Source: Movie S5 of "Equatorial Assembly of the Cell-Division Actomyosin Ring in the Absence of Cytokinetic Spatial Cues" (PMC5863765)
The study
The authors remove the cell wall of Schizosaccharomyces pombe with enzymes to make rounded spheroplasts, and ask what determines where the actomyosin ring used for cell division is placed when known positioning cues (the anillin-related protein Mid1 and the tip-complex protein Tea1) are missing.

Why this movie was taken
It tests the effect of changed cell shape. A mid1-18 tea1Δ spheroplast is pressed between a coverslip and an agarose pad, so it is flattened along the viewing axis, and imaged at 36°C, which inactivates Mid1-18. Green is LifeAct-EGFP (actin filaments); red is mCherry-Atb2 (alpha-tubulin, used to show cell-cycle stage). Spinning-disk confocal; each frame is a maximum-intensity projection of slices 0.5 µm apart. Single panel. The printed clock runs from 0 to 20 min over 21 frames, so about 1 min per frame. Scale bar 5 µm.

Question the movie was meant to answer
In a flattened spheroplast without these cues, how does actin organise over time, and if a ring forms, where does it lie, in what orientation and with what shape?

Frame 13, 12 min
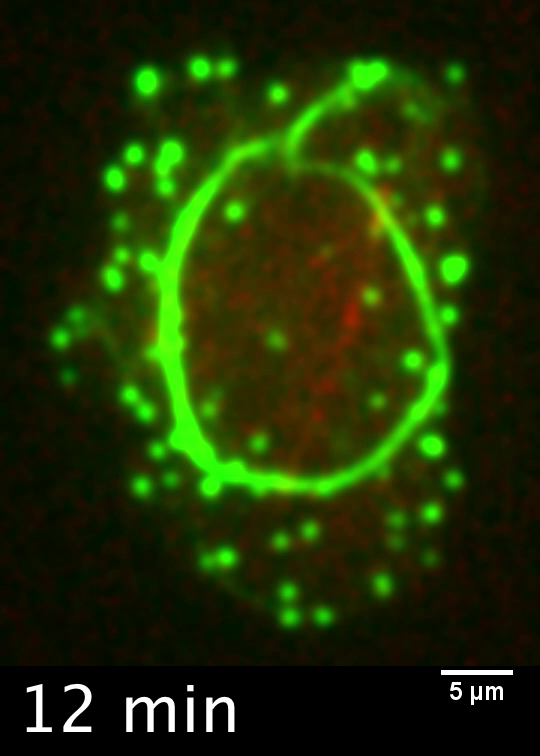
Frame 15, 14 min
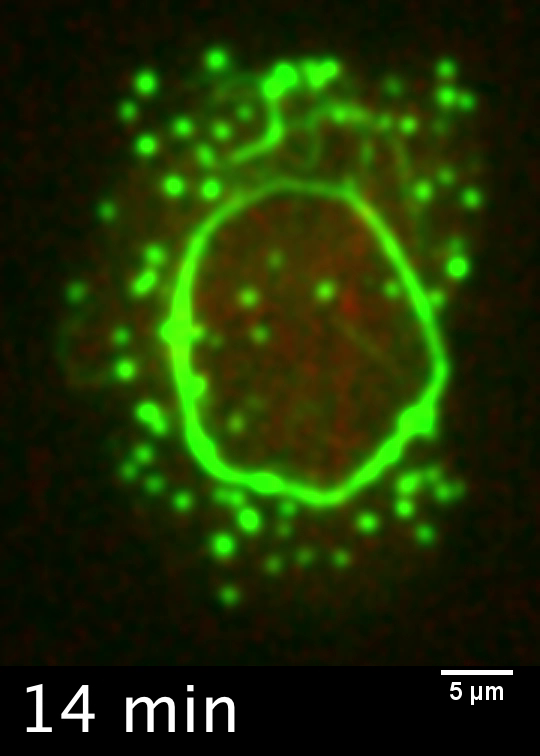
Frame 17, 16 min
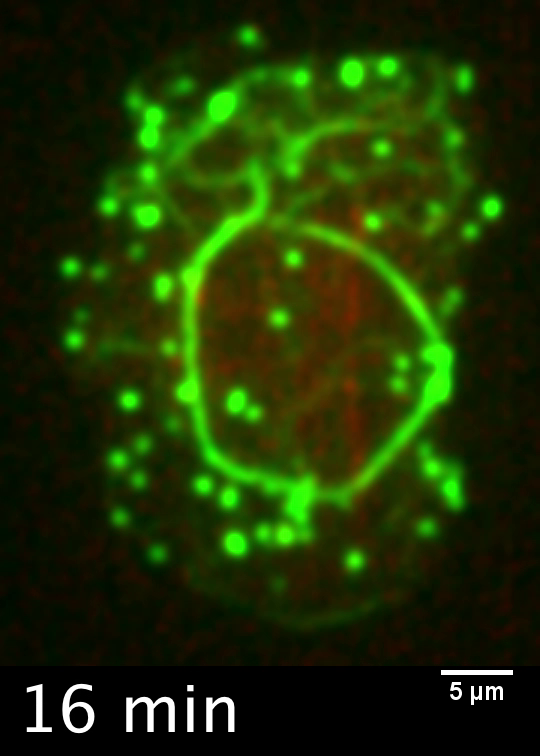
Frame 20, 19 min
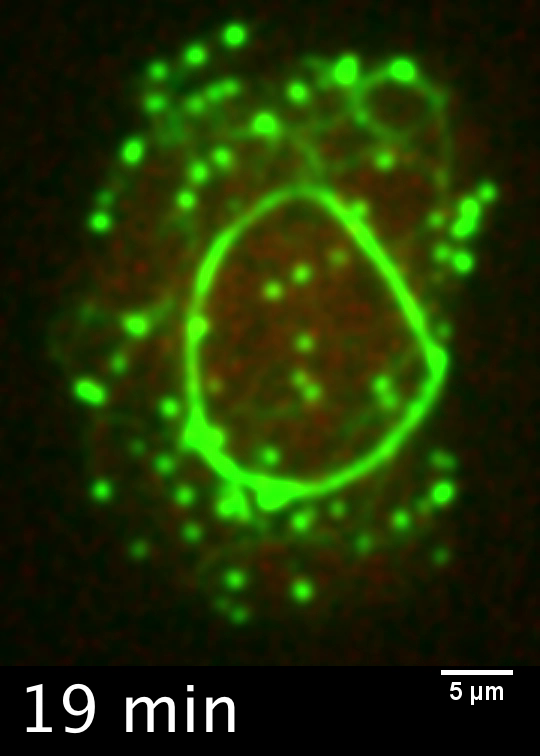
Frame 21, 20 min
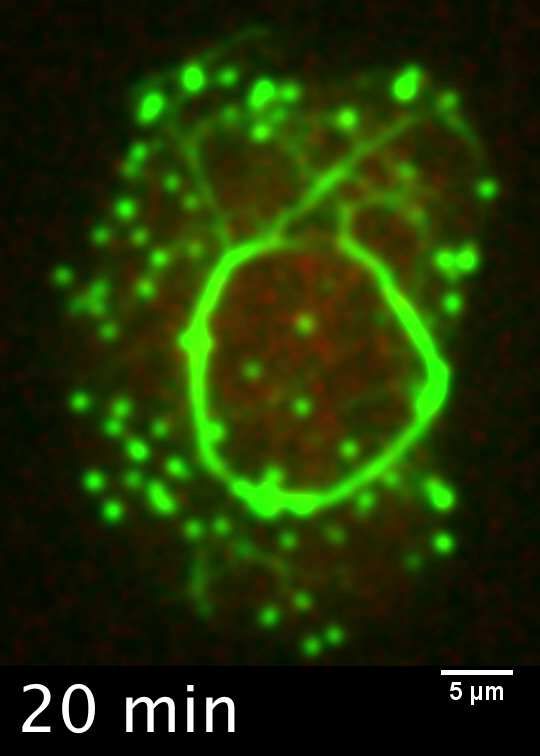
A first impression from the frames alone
One arc of the ring repeatedly opens or peels while the opposite end stays intact. Seen: the same arc is thinned or opened, with bundles splaying outward, at about 12, 14-15, 17 and 20 min, and closed again at 13 and 19 min. The opposite end carries clumps but does not peel. Established: contracting rings in fission yeast spheroplasts can expel actomyosin bundles, mainly at curved regions (PMC5077295). What is unexplained is that the events recur at one place at roughly 2-3 min spacing, although both ends were about equally curved when shedding began. Inference: a stick-slip cycle in which a poorly anchored arc is loaded, lets go, snaps inward or outward, and is rebuilt. Four events sampled once a minute cannot prove periodicity.

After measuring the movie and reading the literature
Yeast division ring repeatedly sheds at one end
In the one flattened, wall-less yeast cell that could be examined, the shrinking division ring thinned, shed cables and closed again in three episodes at the end that moves furthest, which looks like already known shedding and healing and shows no regular cycle.

What could not be tested comes first. There is one compressed cell, no myosin or anchor marker, no z-stack and one image about every 2 min, so the cause of the behaviour is open.

What is seen is that the contracting division ring of this flattened spheroplast repeatedly comes apart at one end. In 9 of 11 traced frames the dimmest part of the ring lies at the end that slides furthest; in the other two that end is bright and continuous. Thick bundles leave the ring there in three episodes: frame 13, frames 15-19 and frame 21, with closure in frames 14 and 20. The opposite end shows no gap or splayed bundle in 10 of 10 frames, but it also dims in frames 16-19, so the two ends differ less than first described.

The suggested rhythm does not hold. Figure 4B shows the same cell at 0, 10, 20, 30 and 40 min, matching frames 1, 6, 11, 16 and 21 by eye. The movie clock therefore probably runs at half time. Three uneven episodes cannot show a period. Ring height rises once, from 6.47 to 7.11 um around the largest gap, then falls to 6.22: one rebound in three episodes.

The stated puzzle, equal curvature of the two ends, is wrong: the shedding end was sharper in frames 11-13 and in 9 of 11 frames overall. Yet curvature is not a full answer. The end was flatter than its opposite in frames 16-17 while shedding, and the right-hand bend was at least as curved in 6 of 11 frames without splaying, although bundles there would have little room to show. Movement is not a full answer either: the left side moved 49 px without opening.

Nearest is PMC5077295, where bundles leave curved regions of compressed rings and rings sometimes disintegrate at the release site. Its release curvature, 1.5 per um, is well above the roughly 0.4 here, a mismatch that counts against a simple transfer. PMC4932180 shows healing after cutting and a severed portion while the rest constricts. Figure 4B plots the bundles and the opened arc without, in the passages I read, discussing them. None of the five uncompressed cells in three other movies showed repeated opening, though some were seen only at low magnification; two had a single trailing bundle or tuft. What remains new is repeated opening and closing at one end of one ring. I score it as a new single-cell case of known behaviour.

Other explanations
1) Stick-slip cycle (load, release, snap, rebuild), about 7%. Test needed: faster imaging; cannot be run. For: one re-expansion of 0.64 um f17-19 around the largest gap, then inward to f21. Against: 1 rebound in 3 episodes; one episode lasts five frames; three episodes cannot show periodicity.

2) Projection or focus as the main cause, about 10%. Test needed: z-stacks; not available. For: the bottom also dims in f16-19 and the cell shifts in f18 and f21. Against: maximum projections, and bundles branch off at gap edges. It may add to the dimming.

3) New actin cables captured by the ring rather than expelled, about 20% as a contributor (not exclusive). Test needed: direction of growth and myosin label; not available. For: a cortical network fills the space outside and filaments bridge the gap. Against: thick bundles continue the ring in f13, f17, f18. LifeAct cannot tell age or direction.

4) Compression, light damage or general disassembly, about 20% as a contributor. Test needed: other compressed cells; not available. For: one repeatedly imaged cell, thinning at both ends. Against: the ring keeps shrinking and re-closes in f20.

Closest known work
Nearest: PMC5077295 (opened; overlapping group). Bundles are expelled during contraction in S. japonicus and S. pombe; in compressed rings about 95% (94 bundles, 18 rings) leave curved regions; rings occasionally disintegrate at the release site. Same: compression on agarose, bundles from a curved end, local opening. Differs: S. pombe mid1-18 tea1-delta at 36 C, a larger and less curved ring at first shedding (inferred scale), and three openings at one end of one cell with re-closure.

PMC4932180 (opened by passages): radial myosin-rich extrusions, laser cuts heal within seconds, one spontaneously detached and severed portion fluctuates while constriction proceeds elsewhere. Same: opening, healing, continued constriction. Differs: not a sliding compressed spheroplast.

PMC5584170 (opened by passages): rings in cell ghosts cluster and break without actin turnover. Differs: no cytoplasm.

PMC5166501 (ring gap repair): seen only as a reference title; could not be opened.

Left as new: only repeated opening and re-closing at the same end of one ring, n = 1 cell.

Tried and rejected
Regular 2-3 min spacing: rejected (clock probably half the true time; f15-19 is one continuous period; three episodes). Equal curvature of both ends at onset: rejected by measurement and Figure 4B. Unchanged opposite end: rejected, it dims in f16-19, though no gap opens. Repeated recoil: 1 rebound in 3 episodes. Movement as a sufficient cause: not supported, since the left side moved without opening. My first version overstated the side bend as always at least as curved (true in 6 of 11 frames) and misquoted the bottom minima; both are corrected. Skeleton counts are contaminated by patches and not area-corrected.

